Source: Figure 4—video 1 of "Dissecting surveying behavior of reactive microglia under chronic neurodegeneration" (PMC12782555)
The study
The authors film acute brain slices from mice infected with prions, and from uninfected mice, to see how microglia interact with neurons during chronic neurodegeneration.

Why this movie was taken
It is an example of individual cells in infected tissue. The slice is cerebral cortex (20 µm thick) from a Cx3cr1/EGFP mouse (EGFP replaces part of the Cx3cr1 gene) infected with the SSLOW prion strain by intraperitoneal injection, at the early clinical stage (125–128 days after infection). Green is EGFP, expressed in myeloid cells, including microglia. Blue is Hoechst, a DNA stain; the paper refers to these as neuronal nuclei. Single panel. Dashed rectangles with green numbers 1 and 2 mark two EGFP-positive cells; dashed circles with white numbers 1–7 mark neurons. These marks are in the same places in the first and last frames. Images were taken every 5 min over 3 h; no clock is printed on the image, and a player bar may appear below it. Scale bar 20 µm.

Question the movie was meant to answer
Over a few hours, do the bodies and processes of the EGFP-positive cells change position or shape, and what contact, if any, do they make with the numbered neurons?

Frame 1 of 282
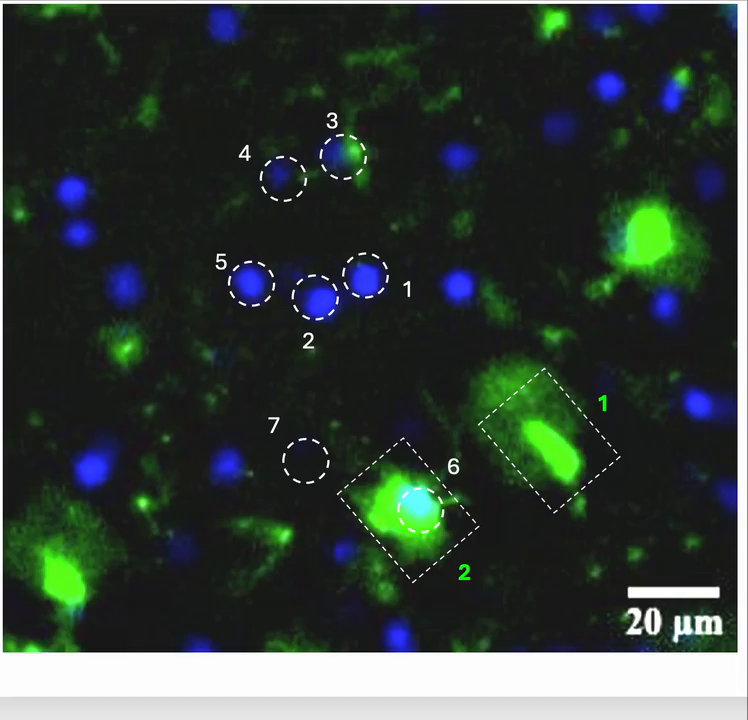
Microglia are the resident macrophages of the brain. In healthy cortex they typically hold their cell bodies still and sample synapses and neuronal somata with fine, motile branches, partly guided by purines acting on P2Y12. Chronic prion infection drives them into a reactive state, and the movie asks whether such cells still survey with processes or instead move their bodies from neuron to neuron.

At the outset, the EGFP-positive cells look reactive: they have large, bright bodies and few resolvable branches, although thin processes may be too dim to detect. Cell 1 has an elongated body about 16 µm long beside a broad, fainter EGFP area, which could be a spread lamella or out-of-focus cytoplasm. Cell 2 is bulky, with short projections, and its EGFP overlaps the Hoechst-stained nucleus of neuron 6. This suggests close body-to-body contact, perhaps partial envelopment, but overlap in depth or the microglia's own nucleus could look similar.

Neurons 1, 2 and 5 have no obvious EGFP-positive contact. A small EGFP-positive element abuts neuron 3, perhaps a process or part of another cell. Neuron 4 is faint, and site 7 has almost no Hoechst signal, so its nucleus probably lies outside the focal plane. One frame cannot show whether any contact is stable or transient.

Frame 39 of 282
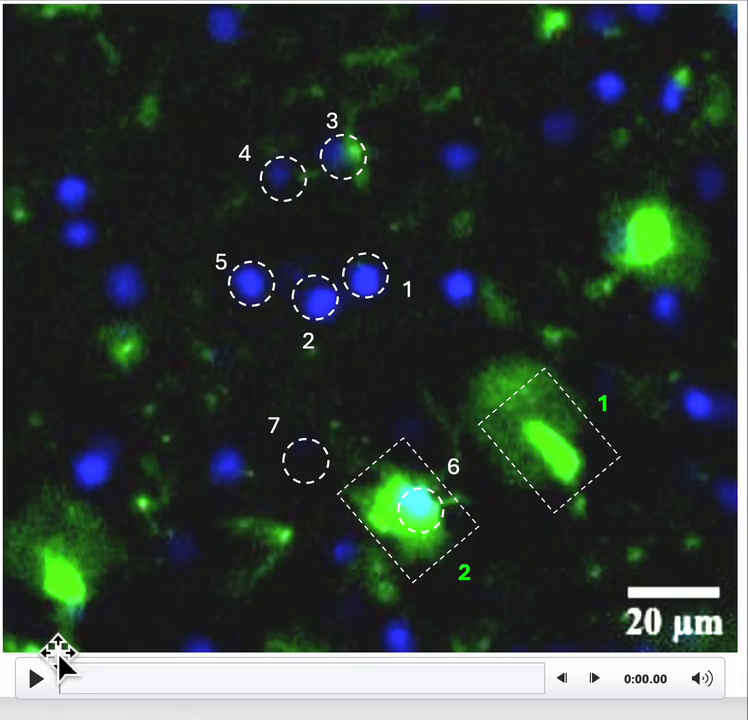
The microglia and neurons show no change here, and probably no biological time has passed: the player bar that has now appeared still reads 0:00.00, so this is most likely the first time point held on screen before playback. Cell 1 keeps the same elongated body and broad, fainter EGFP area, cell 2 overlaps the nucleus of neuron 6 exactly as before, and the small EGFP-positive element still abuts neuron 3.

This stillness therefore cannot be read as stationary cell bodies or as a lasting contact between cell 2 and neuron 6. Even the weakest, finest EGFP-positive elements are identical throughout. In living tissue, microglial processes usually remodel within minutes, so some difference would be expected if successive 5-min images were being shown. Whether these reactive cells move their bodies, extend processes or hold onto neurons remains open.

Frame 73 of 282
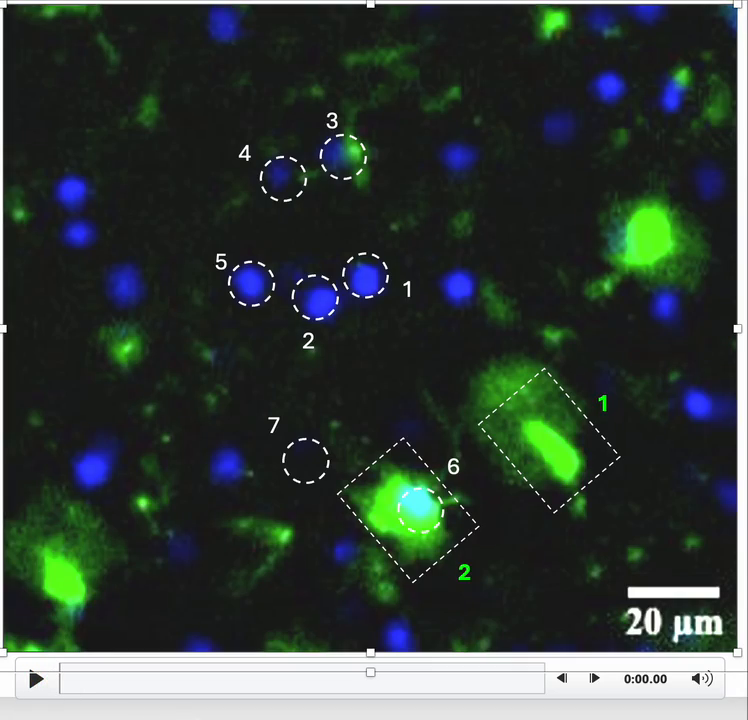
The microglia and neurons again show no change, and the player still reads 0:00.00, which supports the earlier reading that this is the first time point held on screen. Cells 1 and 2 keep their outlines, cell 2 still overlaps the nucleus of neuron 6, and even the thin, weakly EGFP-positive processes elsewhere in the tissue are unaltered.

Three hours sampled every 5 min gives only about 37 images, far fewer than the 282 movie frames, so frame count cannot be converted directly into time in the slice. The interval therefore says nothing yet about how mobile these reactive cells are or how long cell 2 stays with neuron 6. The present arrangement serves only as the baseline: cell 2 already overlaps a neuronal nucleus, whereas cell 1 has no visible contact with any numbered neuron.

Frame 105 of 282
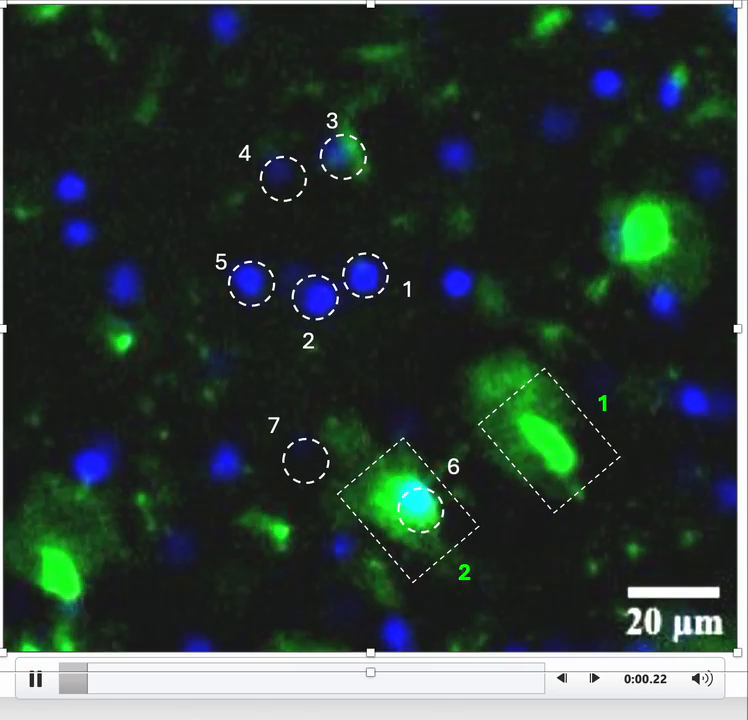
The microglia are now visibly remodelling their edges while their bodies move very little. Playback has begun, and the bar's position suggests only the first few 5-min images have passed. Cell 2 has lost most of its short, spiky projections, including the one reaching past neuron 6, and its bright body looks more compact. A diffuse, weakly EGFP-positive area has appeared between it and site 7, which could be a new lamella from cell 2 or a process entering the focal plane. Such fast change probably reflects actin-driven retraction and extension, although a small focus shift could contribute.

Cell 1 keeps its elongated body, and its faint surrounding area has narrowed. Its body has moved nearly 2 µm while the nuclei around it drifted a little under 1 µm in a similar direction. About 1 µm therefore remains as the cell's own shift, toward its lamella, which is too little to call migration. Cell 2 still overlaps neuron 6's nucleus, so that association outlasts the loss of its projections. Neurons 1, 2 and 5 remain without visible contact.

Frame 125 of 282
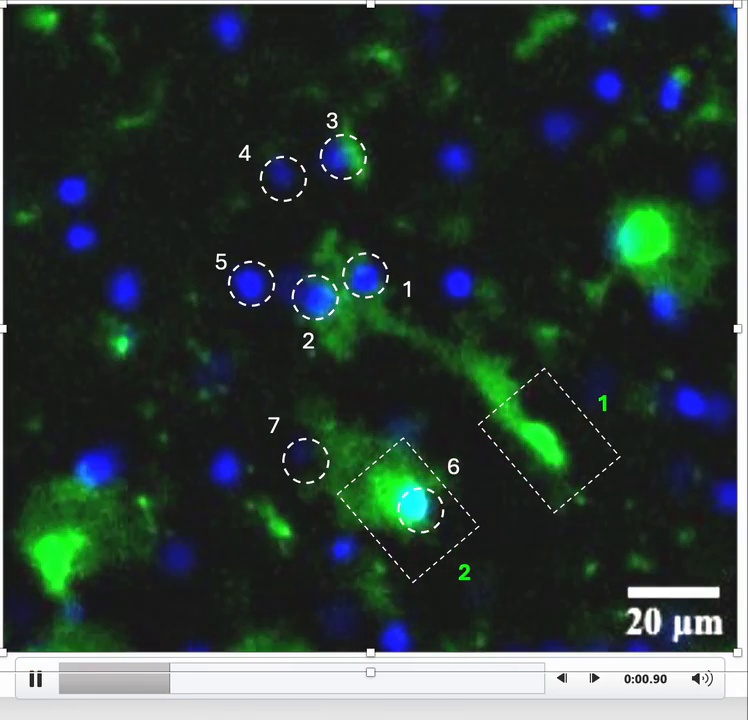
Cell 1 is surveying at long range, sending a process to neurons 1 and 2 while its body stays almost in place. Its broad EGFP-positive area, now better explained as a lamella than as out-of-focus cytoplasm, spreads toward them as a faint, ragged front. The front grazes the unnumbered nucleus beyond neuron 1, then reaches neurons 1 and 2 within the same 5-min step. The trailing part narrows into a thin stalk, and the tip widens between and around both nuclei, overlapping neuron 2 more than neuron 1. The front covers roughly 35 µm in about 15 min, if the player bar spans the full 3 h. This average of a little over 2 µm/min is within the roughly 1–4 µm/min measured for microglial processes in other brain slices [PMC4634193].

Actin polymerization probably drives the leading edge, and cytoplasm flows into the tip. Its direction could reflect a neuronal cue such as purines, but chance exploration is also possible. The EGFP overlap suggests contact with neurons 1 and 2, not proven engulfment.

Cell 2 spreads its lamella to the edge of site 7 while still overlapping neuron 6. Neuron 5 remains untouched.

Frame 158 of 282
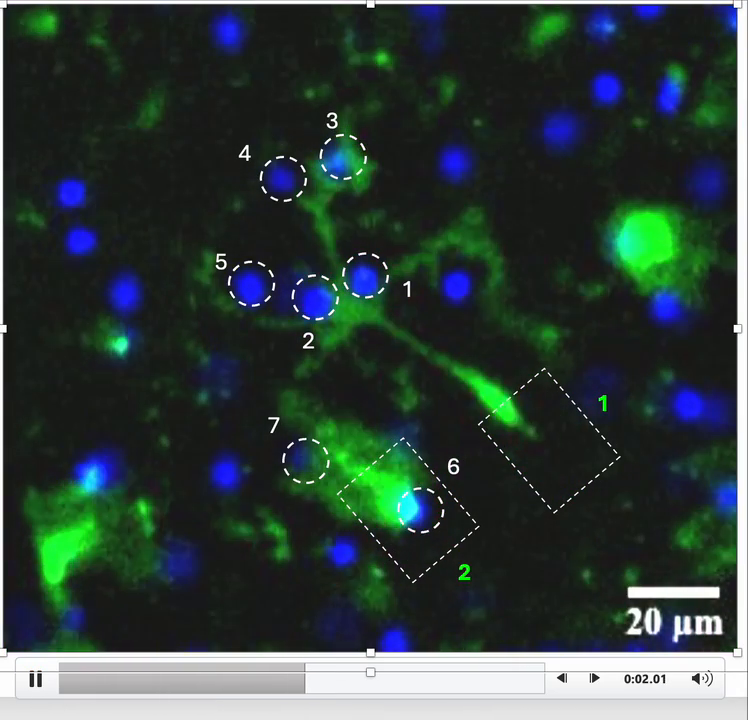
Cell 1 shifts from surveying with a process to moving its whole body, so the earlier long-range process also serves as a leading process. Over roughly 50 min by the player bar, the tip near neurons 1 and 2 splits into several branches. One reaches neuron 3 and the edge of neuron 4, another arches around an unnumbered nucleus beyond neuron 1, and fine strands approach neuron 5. The stalk thins, then the body advances about 10 µm along it within the last 10 min or so, leaving a short tail, while nearby nuclei barely move. Anchored branches with actomyosin contraction at the rear probably pull the body forward. EGFP overlap with neuron 2 declines, favouring passing contact over engulfment.

Cell 2 shifts its bright cytoplasm toward neuron 7, and its lamella now borders that faint nucleus. It is uncovering part of neuron 6's nucleus, which stays in place; this weakens the idea that it is the microglia's own nucleus.

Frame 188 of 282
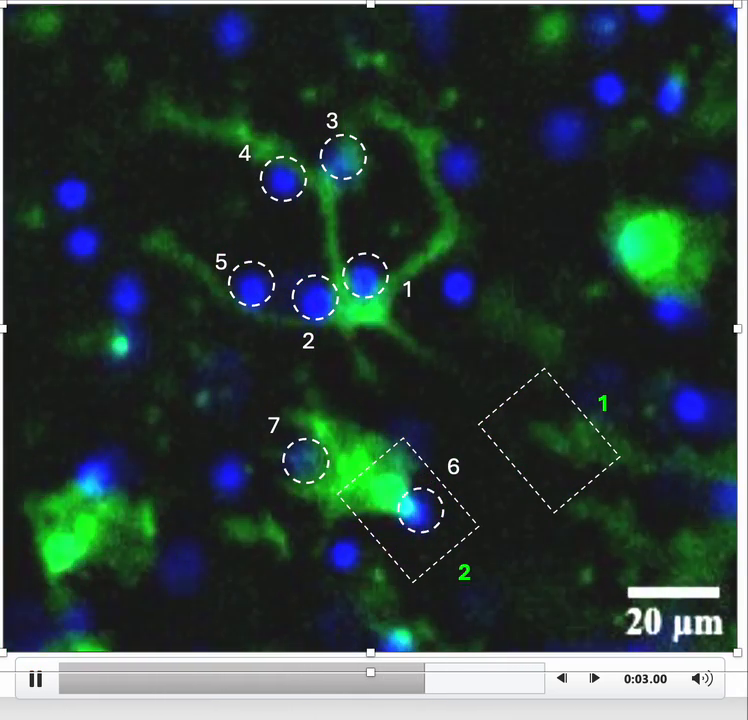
Cell 1 completes a saltatory move: its body slides along the leading process and parks against neurons 1 and 2, which stay in place. It travels roughly 33 µm in the first 15 min of the roughly 45 min elapsed by the player bar, averaging about 2 µm/min and nearing 3 µm/min at the end. Reaching out, anchoring and then hauling the body resembles migration of young neurons; actomyosin contraction at the rear probably drives it here too.

No lasting tail is left on the body's path. The thin thread seen beside it is a separate branch, which grows from the hub at neurons 1 and 2 back toward the starting site while the body passes, and later retracts. So the cell still probes behind itself while moving forward. The body becomes compact and then stays for about 30 min while surveying continues: branches pass neuron 5 and, apparently, neuron 4, the link to neuron 3 thickens, and the arching branch lengthens as its side arm fades. This suggests body-to-body contact without visible engulfment.

Cell 2 advances more slowly, by a few micrometres, bordering neuron 7 while retaining contact with neuron 6's edge. Faint EGFP reaching into cell 1's vacated site probably belongs to a neighbour; it begins just before a brief blurring of the nuclei, so a focus change alone is unlikely to explain it.

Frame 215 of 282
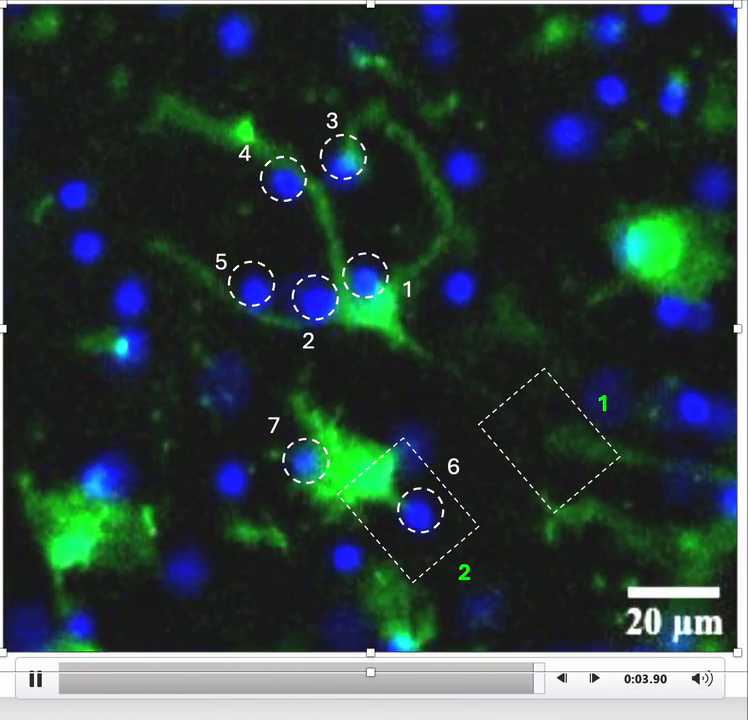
Cell 2 finally uncovers neuron 6's nucleus and moves its body up against neuron 7. Over roughly 40 min by the player bar, its rear edge pulls forward about 6 µm and its centre about 3 µm. Its EGFP covers about half of neuron 6's nucleus at first and almost none over the last 10 min or so, leaving that nucleus round and in place. A fainter Hoechst patch inside cell 2's own rear, beside neuron 6, is probably cell 2's nucleus, which supports neuron 6 belonging to a separate cell. The overlap thus lasted most of the 3 h and ended without visible engulfment, although the rear edge is still only a few micrometres away and may touch neuron 6's unlabelled cytoplasm. Adhesion turnover and rear contraction probably drive the withdrawal. Cell 2's front branch extends past neuron 7, whose nucleus brightens, probably from a small focal change or continuing dye uptake.

Cell 1 stays parked against neuron 1 and close to neuron 2, but keeps remodelling. Of its two rear processes, the club-shaped one disappears while the other thickens at its base. The branch leading to neuron 3 thins and now runs along neuron 4's edge toward a bright swelling beyond it, perhaps pooled cytoplasm or another cell's. The arching branch thins too, so surveying continues while the body rests.

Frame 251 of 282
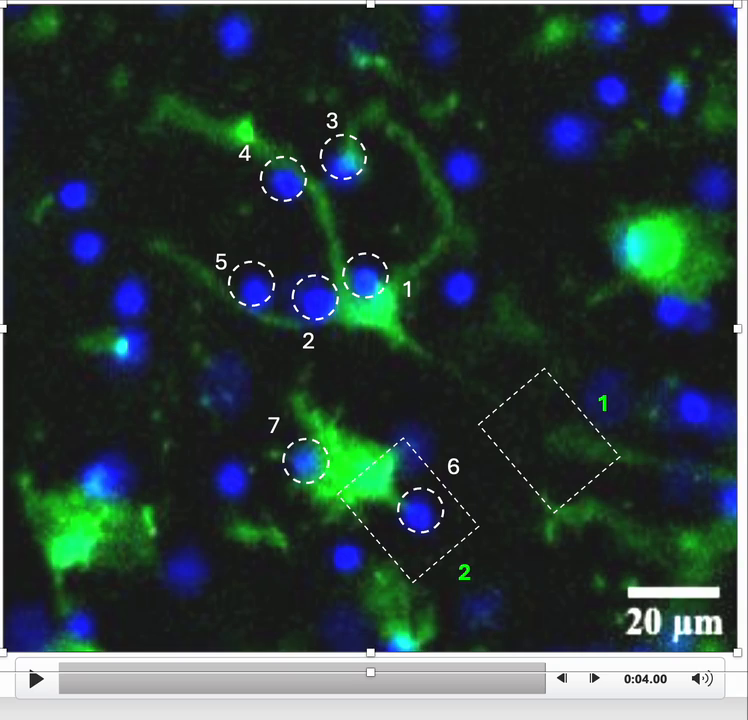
The microglia and neurons show no further change, because playback has stopped at 0:04.00 and the last time point is being held on screen. Even the faintest processes are identical, so this stillness says nothing about whether the cells have settled.

The final arrangement shows the net result of about 3 h. Cell 1's body lies about 50 µm from where it started, against neuron 1 and close to neuron 2, with branches still running past neurons 4 and 5. Cell 2 has moved roughly 15 µm and sits against neuron 7. The numbered nuclei stayed nearly in place and none was visibly engulfed, so these two reactive cells combined process surveying with movement of the body between neurons.

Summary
In this infected cortex, microglia moved by actively remodelling their cell bodies and processes while the neuronal nuclei stayed nearly in place. Times assume the player bar spans the full 3 h.

Cell 1 spread a lamella and, between about 20 and 35 min, extended its front roughly 35 µm to neurons 1 and 2, reaching both in the same 5-min step. The tip branched toward neurons 3–5. At about 80–105 min the body slid along this process, covering most of its roughly 50 µm net path in a burst of about 2–3 µm/min, and then parked beside neurons 1 and 2. Its branches kept remodelling to the end, and one thin branch probed back toward the starting site during the slide. Actin-driven protrusion, anchorage and rear contraction probably powered this sequence.

Cell 2 moved more slowly behind a broad lamella. Its overlap with neuron 6's nucleus shrank from about 60 min, fell to half by 135 min and had almost gone by 165 min, as its body settled against neuron 7, about 15 µm from its start. Movie frames 1–97 and 216 onward are held images, so their stillness is not biological.

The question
The movie answers the question clearly for movement and shape, but only partly for contact. Both bodies changed position and both cells reshaped their processes.

Cell 1's process reached neurons 1 and 2 (frame 125), branches neared neurons 3 and 4 and approached 5 (frame 158), and its body parked against neuron 1 and close to 2 (frames 188–251). Cell 2 overlapped neuron 6's nucleus (frames 1 to about 205) and ended against neuron 7 (frames 215–251).

No numbered nucleus was visibly engulfed, which fits earlier work in which most enveloped neurons in prion-infected mice were only partly encircled [PMC11601909]. Hoechst does not show neuronal membranes or cytoplasm, so true contact, its duration and complete release remain uncertain. Two cells cannot by themselves show that prion infection causes this behaviour. In the study's uninfected slice movie, however, eleven trackable cell bodies each ended within about 8 µm of their start over roughly 5 h while their processes kept remodelling. Long-range body movement has also been reported in some microglia of aged, uninfected mice [PMC13365027], so it is not unique to infection.

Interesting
1. Cell 1 reached first and hauled its body later, whereas cell 2 crept behind a lamella. These may be two migration modes or states of one mode. The difference is clear here, but its generality is unknown. Tracking many cells with an F-actin reporter, with and without myosin II inhibition, would test this.

2. The EGFP-positive cell with a round body, beyond the unnumbered nucleus next to neuron 1, kept overlapping one nucleus at its edge throughout, with the Hoechst signal there growing stronger, while its body moved only a few micrometres. This could be a stable microglia–neuron contact, or the nucleus could be its own. Confidence in contact is low. Membrane-labelled neurons and z-stacks would distinguish these.

3. Weak EGFP-positive processes grew into the area cell 1 had vacated from about 125 min, after it had been empty for about half an hour, and later thinned again. Neighbours may be reoccupying free territory, or the timing may be chance. A focus change came 5 min later, so it does not explain the onset but may add to the later signal. Confidence is low to moderate. Volume imaging after ablating single microglia would test whether neighbours extend processes into the gap, with laser damage elsewhere as a control.

